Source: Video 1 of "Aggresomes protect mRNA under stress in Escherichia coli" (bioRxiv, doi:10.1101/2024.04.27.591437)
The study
The authors image live E. coli under stresses that deplete ATP, such as arsenite, and ask how mRNA relates to aggresomes, membraneless protein droplets known from earlier work to form in such cells.

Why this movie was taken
It appears to belong to the set without arsenite (Videos 1-4), filmed for comparison with treated cells. A chosen transcript carries eight copies of the Pepper RNA aptamer, which fluoresces with the green dye HBC530; cyan most likely shows this mRNA. Which transcript is not labelled; by the paper's order it is probably nuoJ. The strain also carries HslU-mCherry, an aggresome marker, but no separate colour for it is evident in the two frames seen. Structured illumination microscopy, one panel, one cell; the yellow dashed line marks the cell outline. 10 frames; no clock is printed and the interval is not stated. The white scale bar has no printed length (1 µm in the related figure).

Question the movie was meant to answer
How is the labelled transcript distributed inside an untreated cell, and does this change over time?

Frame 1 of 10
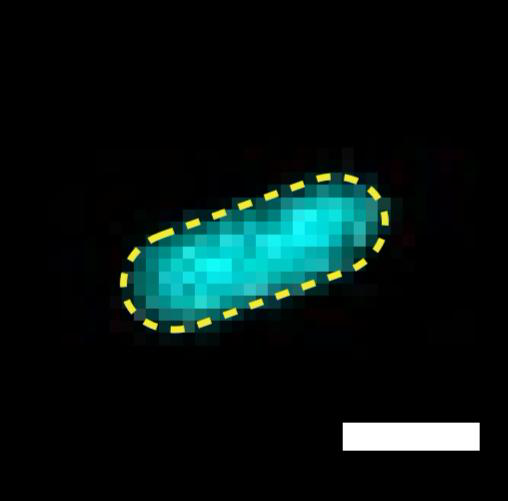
This E. coli cell is probably untreated, so its ATP supply should be intact and its cytoplasm fluid. In such cells RNA polymerase makes mRNA on the nucleoid, ribosomes load onto it, and RNases typically destroy it within minutes, so a transcript pool reflects continual synthesis, movement and decay. Here one transcript, probably nuoJ (a membrane subunit of respiratory complex I), carries eight Pepper aptamers that make HBC530 fluoresce when they bind it, so signal reports where the tagged RNA lies. Earlier work shows that ATP depletion lets proteins condense into aggresomes, marked by HslU. This movie asks how the RNA is distributed without that stress, and whether it stays so.

At the start, the transcript pool occupies most of the cytoplasm, with no single compact focus of the kind an RNA-rich droplet would give. The pool is uneven: Pepper signal is stronger in a broad patch within each cell half, though only about a tenth above the level between them, and weaker toward the envelope and poles. The weaker rim may partly reflect the thinner cell edge and optical blur. The patches could be local concentrations of transcript, perhaps related to nucleoid or ribosome organisation, or chance fluctuations; one frame cannot separate these. HslU-mCherry is not displayed here, so aggresome absence cannot be judged independently.

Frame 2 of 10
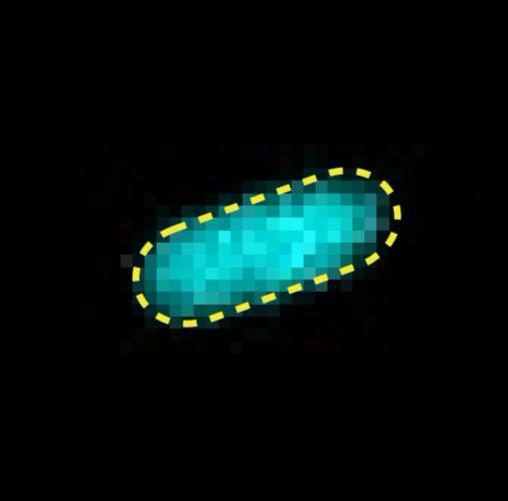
The transcript pool stays spread through the cytoplasm, but its local concentrations do not hold their places. Relative to the cell's own outline, the separate patch in one half has largely evened out, and the strongest Pepper signal now lies in a broad area from mid-cell into the other half. This weakens my earlier suggestion that two patches might follow nucleoid or ribosome organisation, since such a layout should persist longer than a fluctuation, although the unstated interval limits that argument.

The simplest reading is that tagged mRNAs, probably carrying ribosomes, keep moving through a fluid cytoplasm, so chance crowding forms and disperses. Synthesis and decay could also shift the pattern if the frames are minutes apart, and photon noise or a small change in focus could account for part of it. No compact focus has formed, so the RNA shows no sign of condensing into a droplet.

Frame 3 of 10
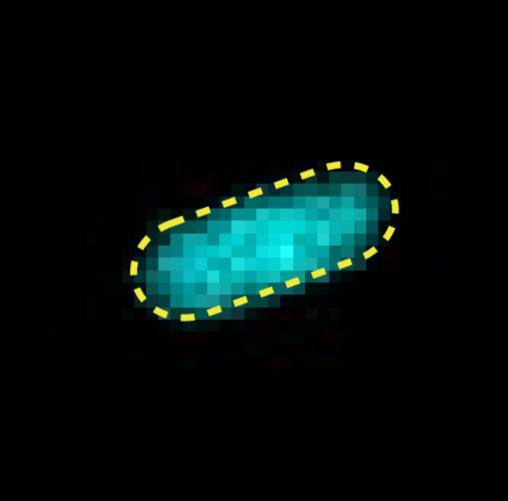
The transcript pool remains dispersed from one cell half to the other, but it gives about a tenth less Pepper signal than a frame ago. The largest loss is in the inner part of the half that had been strongest, which leaves the two halves balanced. Loss of tagged RNA through RNase decay could contribute if the frames are minutes apart, as could bleaching of HBC530 or a slight focus change. Each frame also seems to be displayed relative to its own brightest point, and here that is one isolated spot, so the dimming may not be in the cell at all. I would not read it as falling expression.

The strongest signal still lies near mid-cell, where a rod-shaped cell is thick, but most of the previous unevenness has not carried over. The brightest spot is no wider than the smallest detail recorded and blends into a broad, graded pool, so it is probably noise or chance crowding. A condensing droplet should persist and grow while drawing RNA from the surrounding cytoplasm, and that has not happened here.

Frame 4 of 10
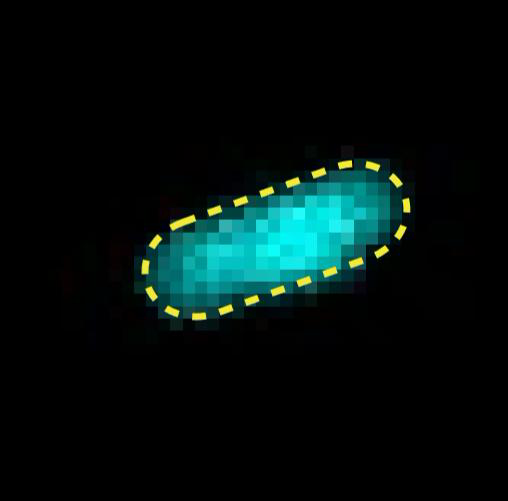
The transcript pool has become more uneven without condensing. Pepper signal has risen from mid-cell into the half that was strongest in frame 2, while the opposite half, especially its polar region, is dimmer; the leading half now carries about 17% more signal than the other. The rise is small overall and confined to one half, and brightness may not be comparable between frames, so it does not rule out RNase decay or HBC530 bleaching. The change in balance between the halves is the safer observation.

Tagged mRNAs may have moved from one half to the other, or new transcripts may have added to the pool if the frames are minutes apart. A change in focus or cell tilt that favours one half could produce much the same pattern. The return of signal to the same half hints at a bias, perhaps set by where the gene is transcribed or where ribosomes lie, so chance crowding is less sufficient than I first suggested. The enriched region spans much of the cell's width, has graded edges and leaves abundant RNA outside it, unlike a compact droplet.

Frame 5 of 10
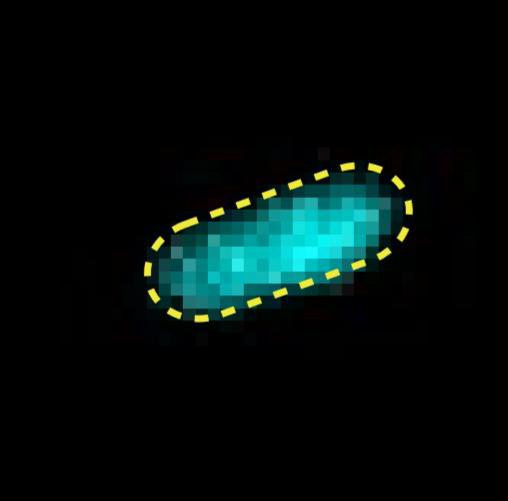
The transcript pool keeps its bias toward the same cell half, now about 20% stronger than the other, while Pepper signal has fallen by roughly 15% overall. The enriched region holds its position along the cell but has lost intensity through mid-cell and lies closer to one long side; the opposite long side has dimmed markedly. Loss along one side suggests that the cell rolled or tilted slightly out of focus, although RNA leaving that region is possible. A preference for one half has lasted two frames. Transcription from a gene copy on that side, or uneven access around the nucleoid, could maintain it, but so could a tilted cell with one half in better focus. Without a DNA or ribosome marker these cannot be told apart.

The opposite half still holds plenty of RNA, although its Pepper signal is grainier. An isolated bright spot there is about as small as the image can record and was not distinct a frame ago, so noise is the safer reading. Nothing yet shows RNA being gathered into a lasting compact body.

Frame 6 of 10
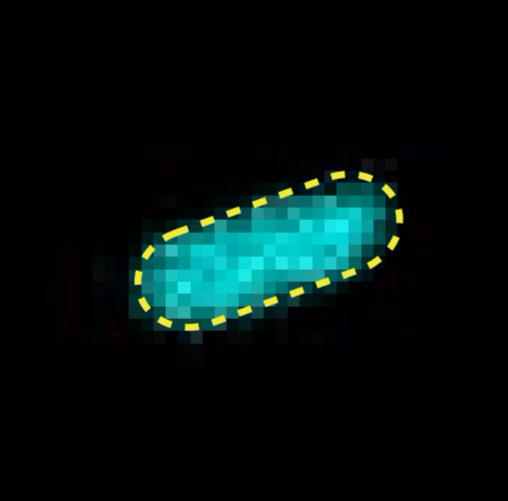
The transcript pool has spread more evenly along the cell. Pepper signal has risen in the previously weaker half, nearly to its pole, while the enriched region in the other half has lost intensity, leaving the two halves close to balanced. My suggestion of a lasting bias set by gene position or ribosome layout is therefore weaker, because a fixed source should have kept that half ahead.

Tagged mRNAs probably exchange between the halves. Single mRNAs tracked in other E. coli studies diffuse slowly but can cross much of a cell within about a minute, so mixing is plausible if the interval is that long. The cell has also shifted slightly, and a change in its tilt could bring the weaker half into better focus without any RNA moving.

The brightest spots are scattered and about a pixel wide, in new places, so they look like noise, and the RNA remains dispersed rather than condensed.

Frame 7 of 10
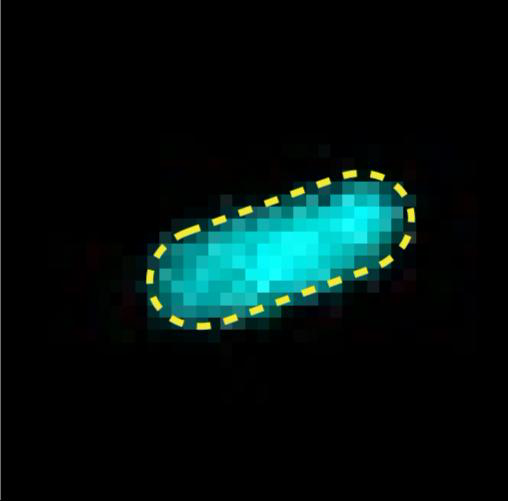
The transcript pool has become uneven again, and its Pepper signal is the strongest so far. The rise is greatest in a broad region around mid-cell that extends toward one pole, while the opposite half keeps its signal and dims only close to its own pole. The two halves remain nearly balanced, so this is a mid-cell enrichment rather than a clear return of the one-sided bias of frames 4 and 5. A smaller patch near one pole was already present a frame ago and has brightened roughly in place, so it is less likely to be noise alone.

Tagged mRNAs may be crowding around mid-cell, where ribosomes collect between separated nucleoids in other E. coli work, but no DNA or ribosome marker tests that here. A cell moving into better focus could also brighten its thick middle.

The mid-cell enrichment is broader than the earlier specks, but it is elongated, merges into the neighbouring RNA and leaves much of the pool outside. It looks like loose crowding rather than a droplet, though only persistence in the same place would test that.

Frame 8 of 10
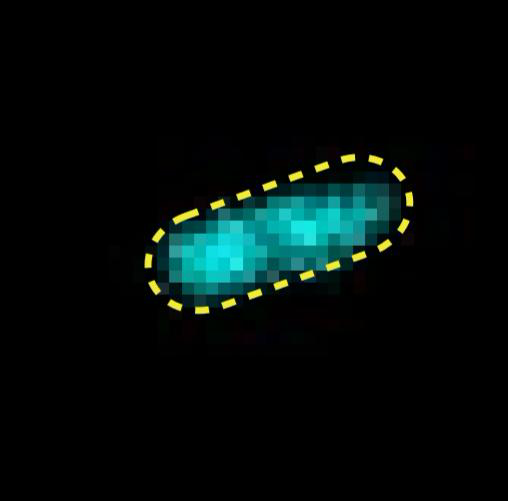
The transcript pool has split into two broad concentrations, one in each cell half, with about 30% less RNA signal between them. The mid-cell enrichment did not persist, which supports loose crowding over a stable droplet. The half that was slightly weaker now has the strongest patch, and the spot near the other pole has faded, so that spot was not lasting.

A similar but much shallower two-part layout appeared in frame 1. Two nucleoids could place transcription in both halves, but that is a guess without a DNA marker. Ribosomes in growing E. coli are strongly segregated from the nucleoids, and most translation is thought to occur on mRNAs that have diffused into ribosome-rich regions (PMC4488752). A gap at mid-cell is therefore not what translated mRNA flanking two nucleoids should show, and chance redistribution could give the same pattern twice.

Pepper signal has dropped most at mid-cell, along the sides and toward one pole, while the opposite polar region has kept its strength. Such an uneven loss fits a tilted or partly defocused cell better than uniform RNase decay or HBC530 bleaching, but blur alone should fill a gap rather than open one. Both patches have graded edges and RNA remains between them, so neither yet resembles a compact droplet.

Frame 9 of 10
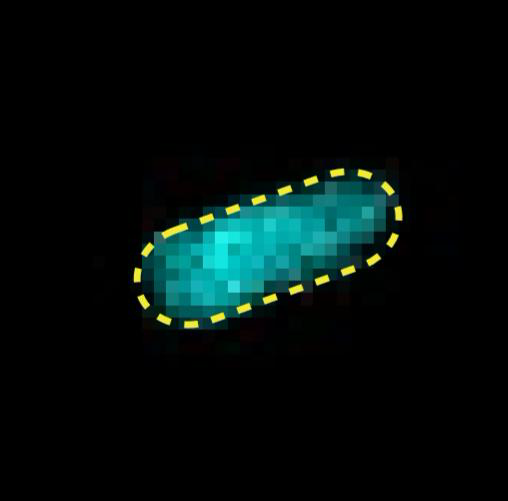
The transcript pool has lost its two-part layout and now grades from one half to the other. Pepper signal fills the former gap, while the patch in the weaker half has flattened and that half fades toward its pole. The result is the strongest one-sidedness so far: the half that took the lead in frame 8 carries nearly 40% more signal than the other. Two nucleoids should keep their positions over a single step, so my nucleoid explanation for frame 8 is weaker. Tagged mRNAs spreading through a fluid cytoplasm would fill the gap, though a focus change as the cell shifted could blur two patches together.

The lead now belongs to the half opposite the one favoured in frames 4 and 5, which argues against a fixed bias. Chance movement alone would rarely unbalance a pool of several hundred independent RNAs this much, so either the tagged molecules are few, they move together, or tilt has dimmed one end. The brightest patch is smaller than before and lies closer to one side wall. A growing droplet should empty its surroundings, but RNA around this patch remains abundant. Signal along much of the sides has returned, so at least part of the last loss there was probably focus.

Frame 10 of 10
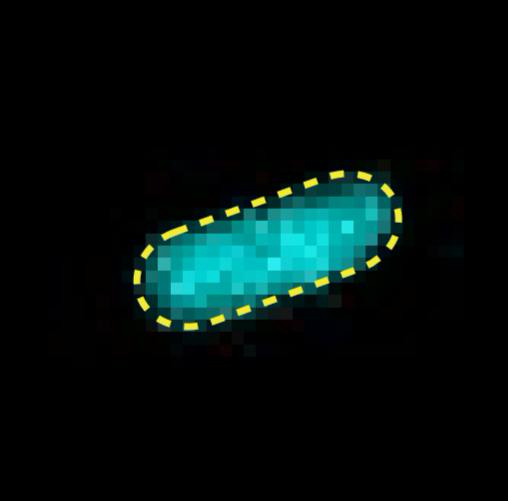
The transcript pool ends the movie still dispersed, and the patch that led in frame 9 has dissolved into it. Tagged RNA is now strong in both halves, in a broad region just beyond mid-cell and a looser one nearer the opposite pole, with abundant RNA joining them. A droplet held together by RNA or protein contacts should have kept its place and contents, so that patch was probably transient crowding. The brightest remaining spots are as small as earlier noise.

The balance has been restored almost entirely by a rise of about a third in the half that had been weak; the other half has hardly changed overall. Tagged mRNAs spreading back would be expected to lower the leading half, so a recovered focus or tilt may explain much of the rise, and new transcription could add if the interval is minutes. Brightness may not be comparable between frames, so slow bleaching or net RNA loss cannot be excluded.

Across ten frames the lead has switched between halves repeatedly, and the unevenness of one frame has not predicted that of the next, so I read too much into single-frame biases. The pattern fits mobile mRNA in a fluid cytoplasm, with fluctuations but no lasting condensation. Only arsenite-treated cells can show whether ATP depletion changes that.

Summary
In E. coli, RNA polymerase makes mRNA on the nucleoid, ribosomes translate it, and RNases usually destroy it within minutes. Here one transcript, probably nuoJ, carries Pepper aptamers that light HBC530. The cell is probably untreated, so its cytoplasm should be ATP-rich and fluid. No clock or interval is given, so times are frame numbers; a companion movie prints steps of 00:10 without units, which may not apply here.

The RNA pool occupied most of the cytoplasm throughout. It began with a loose concentration in each cell half (frame 1), was strongest near mid-cell in frame 3, and leaned toward one half by 17-20% in frames 4 and 5. It was nearly balanced in frame 6, enriched around mid-cell in frame 7, and in two patches with about 30% less signal between them in frame 8. That gap filled in frame 9, when the opposite half led by nearly 40%, the largest imbalance of the movie. The halves were balanced again in frame 10. Mobile mRNA probably explains some of these shifts. The half-to-half swings exceed fine-grain noise, but focus and cell tilt could produce much of them. Each frame seems to be scaled to its own brightest point, so overall rises and falls do not measure RNA amount, and slow RNA loss or bleaching is not excluded.

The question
The movie answers partly. In this cell the tagged RNA is dispersed, and its unevenness changes without settling into a lasting compact body; one frame's pattern does not predict the next. Frames 1, 3, 6 and 10 show the dispersed pool best. Frame 8 is the strongest challenge, but its two patches are broad and graded, RNA remains between them, and frames 9 and 10 show them merging into the pool. In the companion Videos 5 and 6, which probably show arsenite-treated cells, the same kind of signal gathers into rounded bodies at the poles and the rest of the cell goes dark. Nothing like that occurs here.

The movie cannot show whether the changes are true RNA movement, since the interval is unknown and focus may vary. Coarse sampling (about 0.09 µm if the bar is 1 µm) could hide small clusters. HslU is not displayed and only one cell is shown, so this movie alone does not test any link to aggresomes.

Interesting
First, the RNA shows no envelope enrichment; signal is strongest inside the cell and falls toward each side in every frame, much as expected for a filled rod. Other work finds inner-membrane-protein mRNAs enriched at the membrane, and that for one such mRNA this depends on translating its signal region (PMC4874777). If this is nuoJ, the tag may report untranslated RNA or decay fragments, or blur may hide a rim. Confidence is low; two-colour FISH against the coding region and tag, with a membrane dye, would test it.

Second, two concentrations appear in frames 1 and 8, and more loosely in frame 10. Segregated nucleoids could shape the pool, but ribosomes are strongly segregated from nucleoids (PMC4488752), so translated mRNA should not leave a gap at mid-cell between them. The layout's disappearance also favours chance or tilt. Confidence is low; a DNA marker and z-stacks would test it.

Third, the RNA-filled region is as long in frame 10 as in frame 1 (about 1.9 µm if the bar is 1 µm), but it varies by more than a tenth between frames. The drawn outline has the same size in every frame, so it cannot report growth. Slow growth could therefore be missed; timed phase-contrast imaging would decide.

